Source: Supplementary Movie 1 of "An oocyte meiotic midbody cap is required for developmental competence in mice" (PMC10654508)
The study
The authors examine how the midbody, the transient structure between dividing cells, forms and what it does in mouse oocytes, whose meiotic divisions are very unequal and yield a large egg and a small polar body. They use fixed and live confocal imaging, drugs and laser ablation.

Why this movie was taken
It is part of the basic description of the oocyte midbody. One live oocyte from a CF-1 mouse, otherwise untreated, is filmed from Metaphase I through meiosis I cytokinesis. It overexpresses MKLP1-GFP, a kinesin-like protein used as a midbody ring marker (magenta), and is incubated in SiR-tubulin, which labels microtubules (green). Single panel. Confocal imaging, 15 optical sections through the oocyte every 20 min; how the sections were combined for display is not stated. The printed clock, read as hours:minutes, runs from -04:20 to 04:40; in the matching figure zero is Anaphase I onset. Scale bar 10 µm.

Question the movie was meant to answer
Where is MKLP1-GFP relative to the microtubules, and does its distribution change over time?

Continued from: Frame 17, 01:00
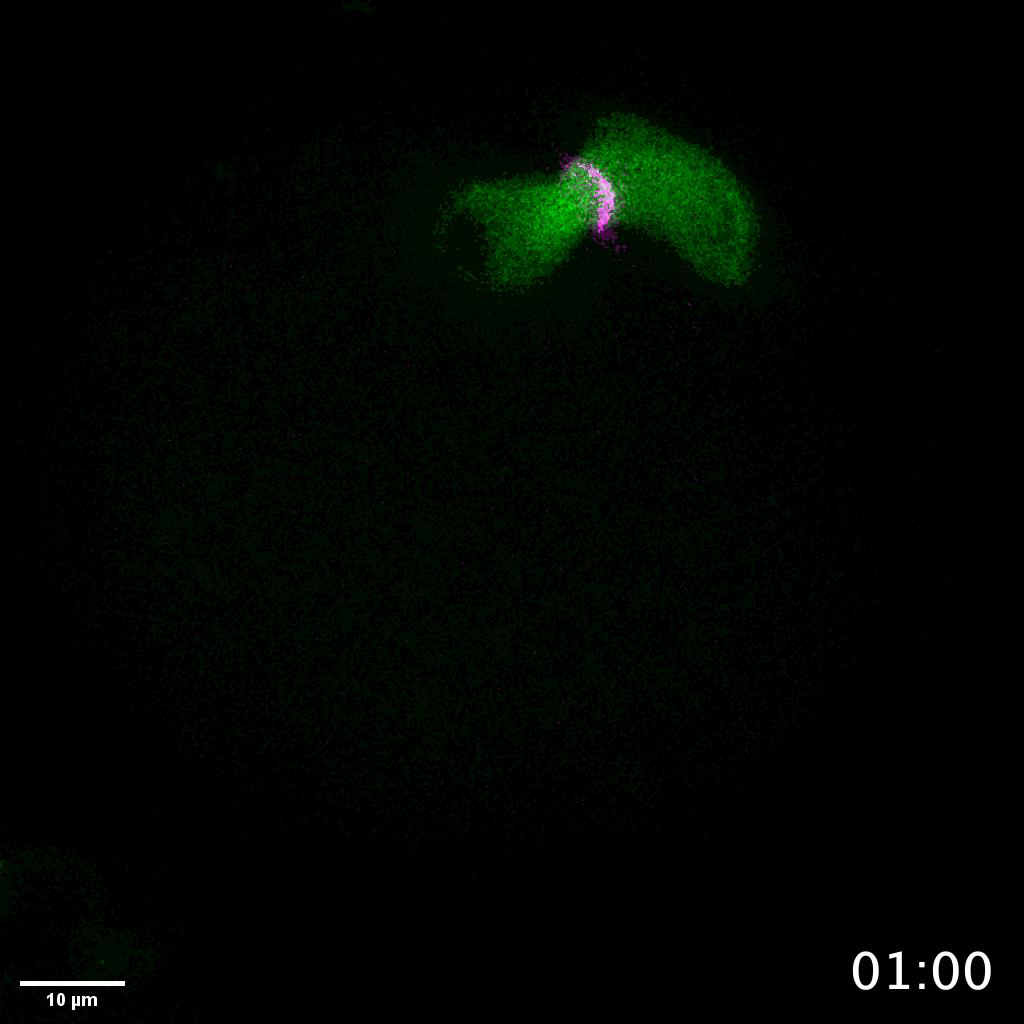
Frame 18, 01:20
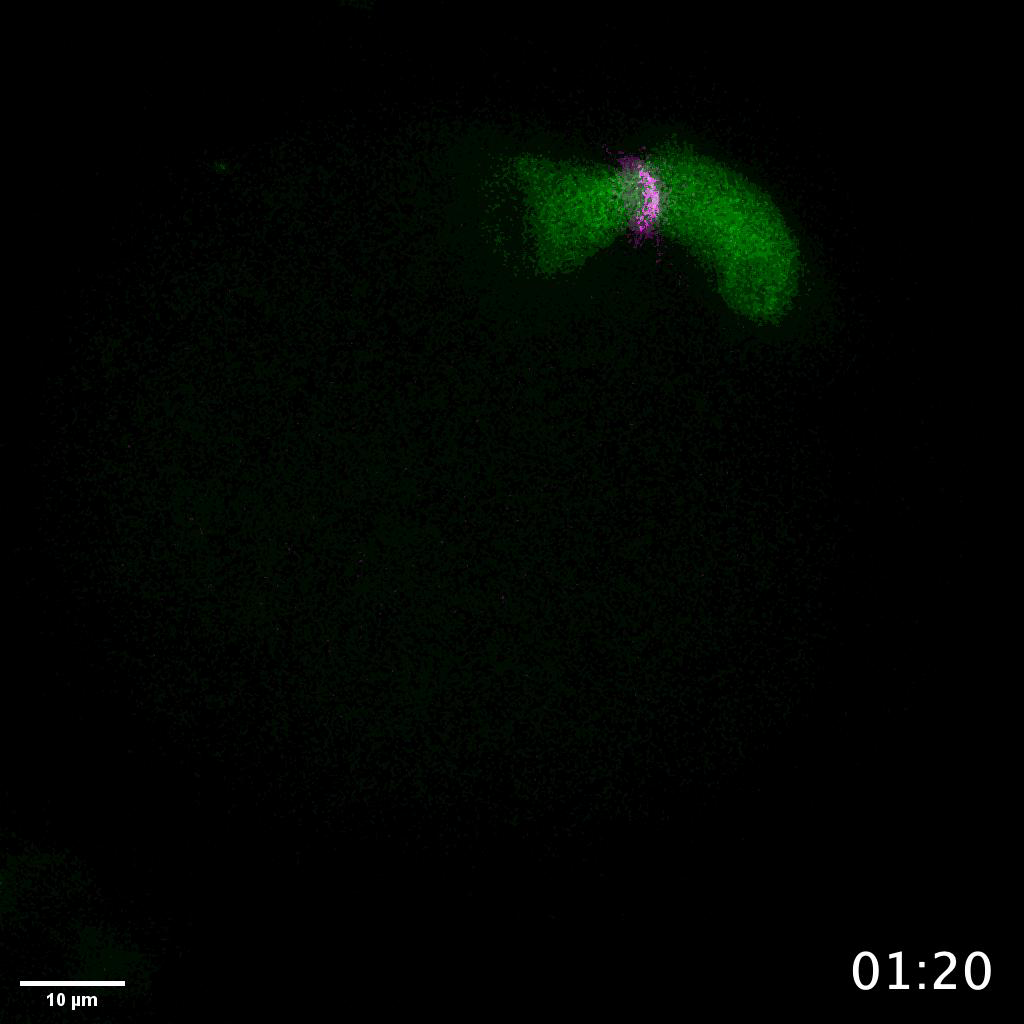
The oocyte is remodelling its midzone while cytokinesis nearly stalls. The waist stays about 6–7 µm wide, barely below its last measurement, which supports resistance from the packed bundle, though tilt could still hide some closure.

MKLP1-GFP keeps its arc, still bulging about 2 µm toward the polar-body side, with the weaker haze filling its hollow on the egg side over about 3 µm. Its persistence through a further turn fits a curved, cap-like sheet, although a tilted ring showing its wall remains possible; no open ring is resolved. The band becomes patchier and its summed signal falls by roughly a sixth, so some protein may be leaving, or bleaching or moving out of focus.

The egg-side SiR-tubulin beside the midzone falls by about a third and the chromosome pocket loses its sharp edge, yet the egg half still brightens toward the waist. Disassembly therefore reaches the bridge but has not removed the stabilised overlap. The polar-body half, now the stronger array, loses most of its shoulder beside the waist and becomes a curved bundle, probably conforming to the small cell's cortex. The band turns about 14° while shifting 4–5 µm along the surface, about twice the turn that rolling alone would give, so the bridge is probably also flexing.

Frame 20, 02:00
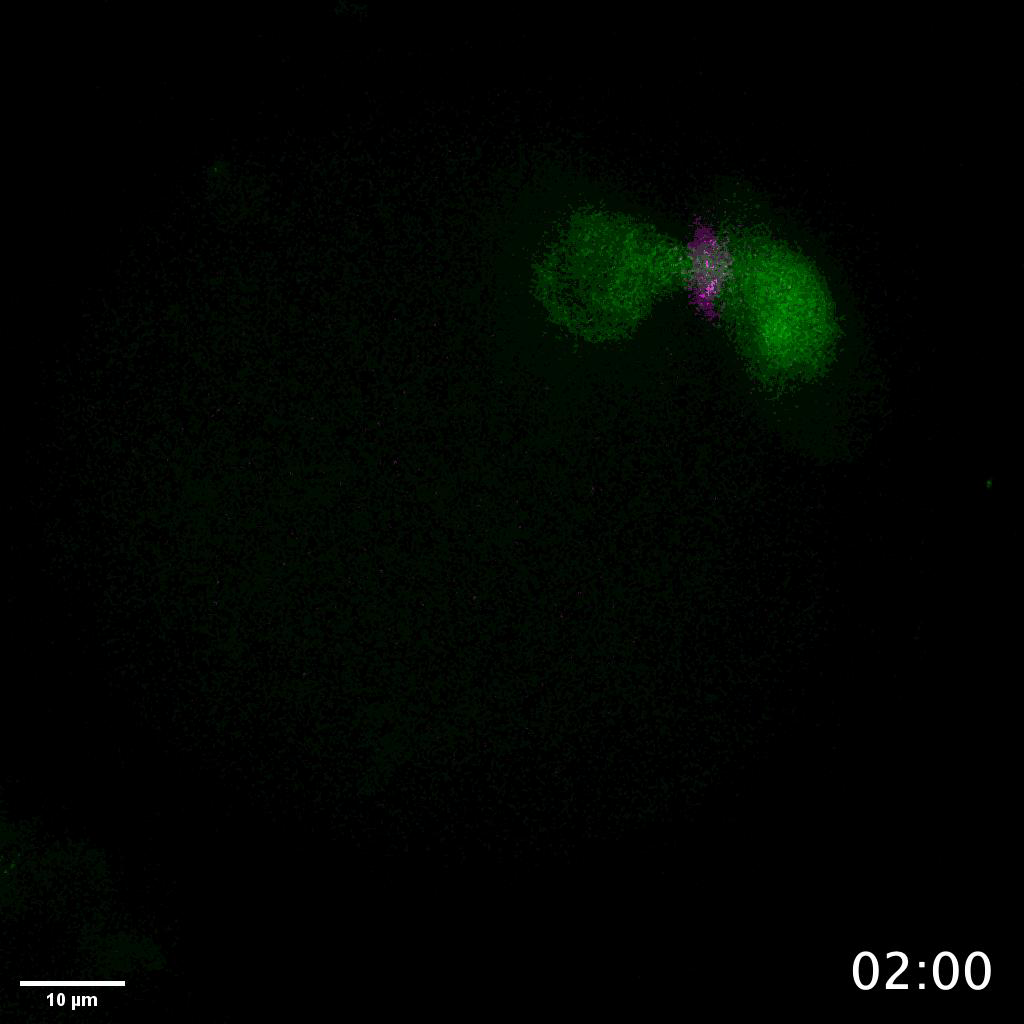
The oocyte is turning its midzone into an intercellular bridge while the microtubules on each side reorganise separately. The egg-side neck tapers from about 6–7 to 4–5 µm, so narrowing has not stopped. MKLP1-GFP loses its one-sided shape: the arc is still bowed toward the polar body at 01:40, but by 02:00 it is nearly straight, with haze equal on both sides. The curvature may have relaxed as the bridge microtubules thinned, or the bridge may have turned relative to the view.

MKLP1-GFP still spans about 9–10 µm, reaching past the SiR-tubulin on both flanks. This strengthens the case for a membrane-associated collar around the bundle, though no open ring is resolved. The bright band first breaks into clusters, then dims to a roughly 4 µm-deep haze with few bright spots. Its summed signal falls by about a third, so spreading alone does not account for the dimming; loss, photobleaching or depth could contribute.

The egg-side fan persists at 01:40, then by 02:00 becomes a rounded array about 12 µm across enclosing darker patches. Microtubules are probably regrowing around the egg's chromosomes, an early step toward the meiosis II spindle, although bipolarity is not visible.

The polar-body array shortens into a dense mass, leaving dimmer tubulin beside the bridge. Its midzone-linked bundles are probably disassembling as the rest gathers around the discarded chromosomes.

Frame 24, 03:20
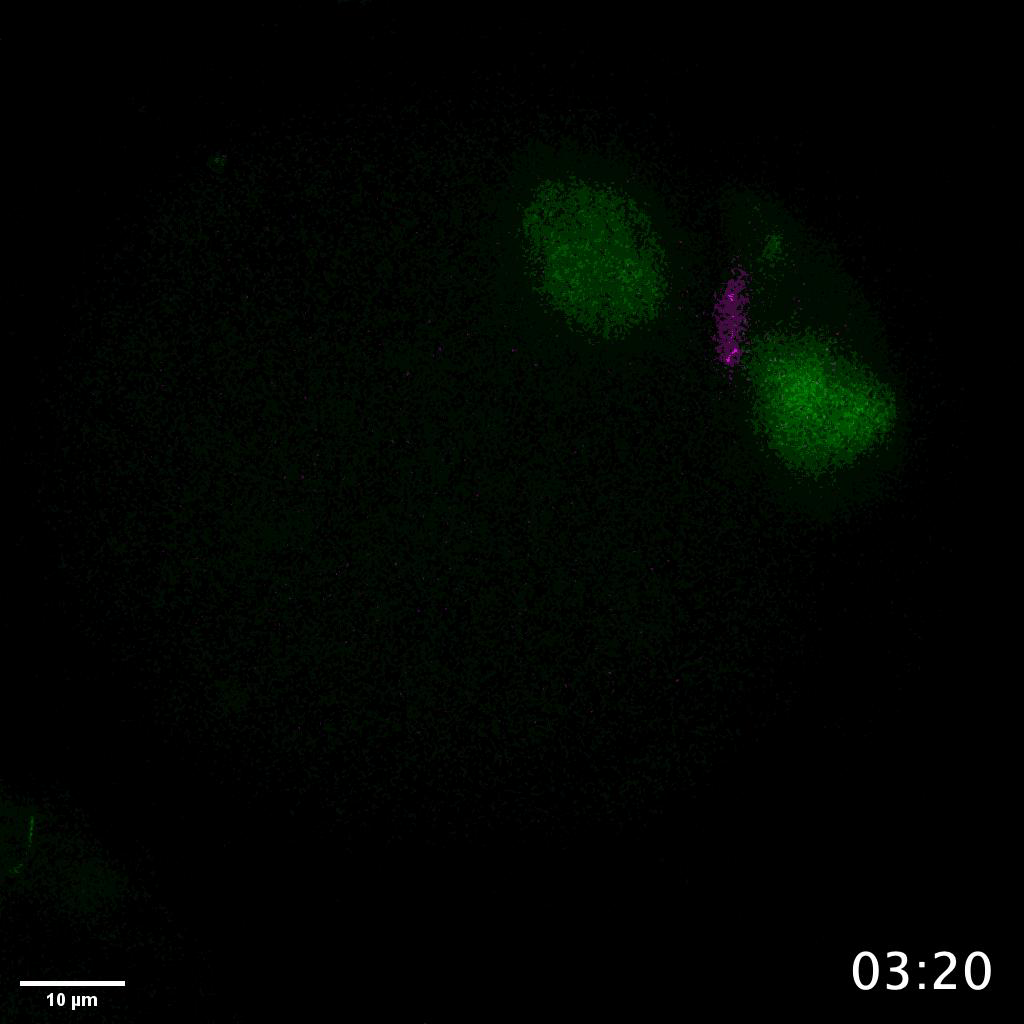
The oocyte is clearing microtubules from its intercellular bridge, while MKLP1-GFP stays behind as a separate midbody structure. The egg side goes first: its SiR-tubulin neck tapers to a thin tip by 02:20 and is gone at 02:40. The polar-body array still touches the band at 02:40, so its link outlasts the egg's, then withdraws by 03:20. Local severing or depolymerisation probably does this. It does not prove abscission, because the membrane is unlabelled.

MKLP1-GFP now holds a dim band about 10 µm by 3 µm without visible SiR-tubulin. Centralspindlin therefore no longer appears to need a dense bundle to stay in place, which fits anchoring to membrane or midbody matrix. The band's unchanged span also shows that tubulin narrowing did not measure closure of this structure.

The egg's array fills its dark pockets and becomes a compact oval about 16 by 12 µm, probably an early meiosis II spindle, although its poles are unresolved. The polar body's microtubules gather away from the bridge, leaving one small separate patch.

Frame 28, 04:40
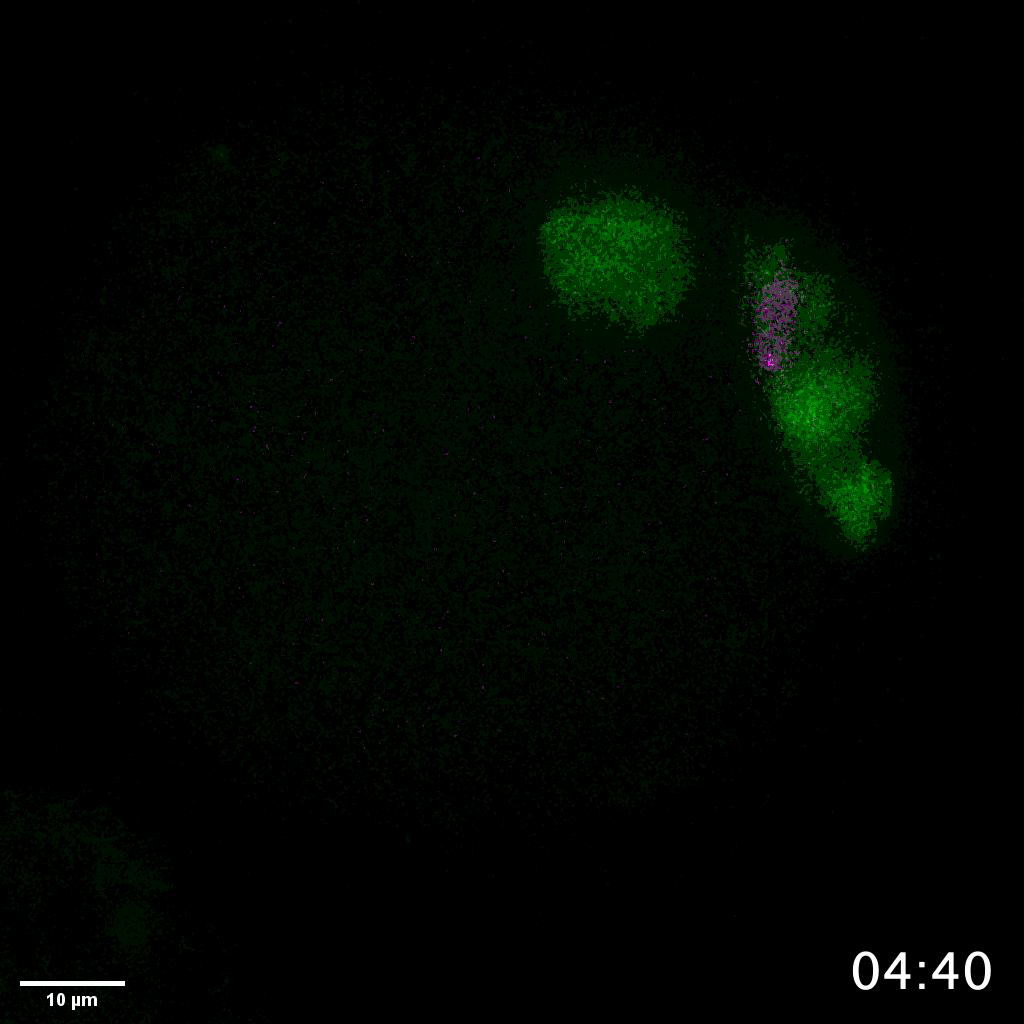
The oocyte keeps its MKLP1-GFP midbody band for a further 80 minutes, while polar-body microtubules spread back around it. The band remains about 10 µm long but moves steadily some 4 µm away from the egg, toward the polar body's outer edge, and broadens from 3 to about 4 µm. The polar body's faint background tubulin outlines this cell, and its outer edge and the dim gap facing the egg hardly move, so rolling is an unlikely cause. The band shifts from the egg-facing edge to inside that outline, which fits a midbody remnant drawn onto or into the polar body, though it could lie above or below it. Without a membrane label, inheritance and abscission stay unproven.

SiR-tubulin first touches the band's outer side, then overlaps it by 04:20. Regrowing polar-body microtubules are the likely source, but projection could superimpose separate layers. The earlier clearing may therefore not have been lasting on this side; the egg side stays clear.

The polar body's single mass splits into lobes, probably as microtubules assemble around scattered chromosome groups. The egg's array stays compact at about 12–15 µm without resolved poles, so a mature meiosis II spindle is not yet demonstrated. It looks oval only at the two time points when the whole field, cytoplasm included, is brighter, so this change of shape is probably depth or imaging rather than remodelling.

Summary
The oocyte divides by turning a cortical spindle end-on to the surface, extruding its outer half and making its midzone into a bridge between egg and polar body. From -04:20 to about -01:40 the Metaphase I spindle lengthened from about 23 to 32 µm, lying roughly parallel to the cortex. MKLP1-GFP formed no visible focus on it, consistent with the Cdk1 restraint known from other cells. At 00:00 MKLP1-GFP appeared as a deep, loop-like equatorial zone. By 00:20 the spindle had swung nearly perpendicular to the surface, bulging it outward by about 5 µm, and MKLP1-GFP formed a thin line. In other mouse oocytes, actin driven by Cdk1 inactivation pushes the anaphase spindle outward [PMC6168559]. MKLP1-GFP became a bright arc at 00:40 as the microtubule waist narrowed from about 13 to 8 µm, probably under actomyosin constriction. The waist was 6–7 µm wide at 01:20.

By 02:00 the arc had straightened and the egg's microtubules were rounding up, probably around its chromosomes. SiR-tubulin left the egg side of the bridge by 02:40 and the polar-body side by 03:20. The MKLP1-GFP band persisted to 04:40, dimmer than at its peak and shifted into the polar body's outline, where tubulin overlapped it again. Without membrane or chromosome labels, abscission and chromosome separation remain inferred.

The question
The movie answers the question clearly for overall location and timing, and partly for finer structure. MKLP1-GFP changes from undetectable on the metaphase spindle (-04:20 to -00:20) to a zone across the middle of the anaphase microtubules (00:00). It thins along the spindle axis (00:20), then narrows and bows toward the polar body at the waist (00:40 to 01:40), with its ends reaching past the tubulin edge. It then straightens and becomes hazier (02:00), outlasts the bridge microtubules (03:20) and later overlaps polar-body tubulin (04:40). The loop at 00:00 hints at a hollow arrangement, but a closed ring around the microtubules is not resolved, because tilt and the unknown display of sections limit depth. Dim early signal could hide dispersed protein, and overexpression could exaggerate spread or persistence. This is one oocyte.

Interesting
1. The MKLP1-GFP arc bulges about 2 µm toward the polar body from 00:40 to 01:20, with haze in its egg-side hollow, and straightens only between 01:40 and 02:00. The midzone may be a curved, cap-like structure with different sides; a tilted ring is an alternative. Confidence is moderate for the shape, low for the cause. Super-resolution 3D imaging with endogenous MKLP1 and a membrane label would test it.

2. Bridge microtubules disappear from the egg side before the polar-body side, and tubulin returns only on the latter. The two cells may differ in severing activity or microtubule nucleation. I am fairly sure of the order in this oocyte, but not of the cause. Faster imaging of EB3 and spastin or katanin, with local perturbation in several oocytes, would test it.

3. The band stays about 10 µm long after its microtubules clear, then moves about 4 µm while the polar body's edges hardly move. It may be anchored to membrane or matrix and inherited by the polar body; in other cells centralspindlin binds membrane phosphoinositides through its GAP subunit [PMC12886786]. Confidence is moderate for persistence and movement, low for inheritance. Membrane labelling, FRAP, a cytoplasmic-exchange assay and late nocodazole would test anchoring and abscission.

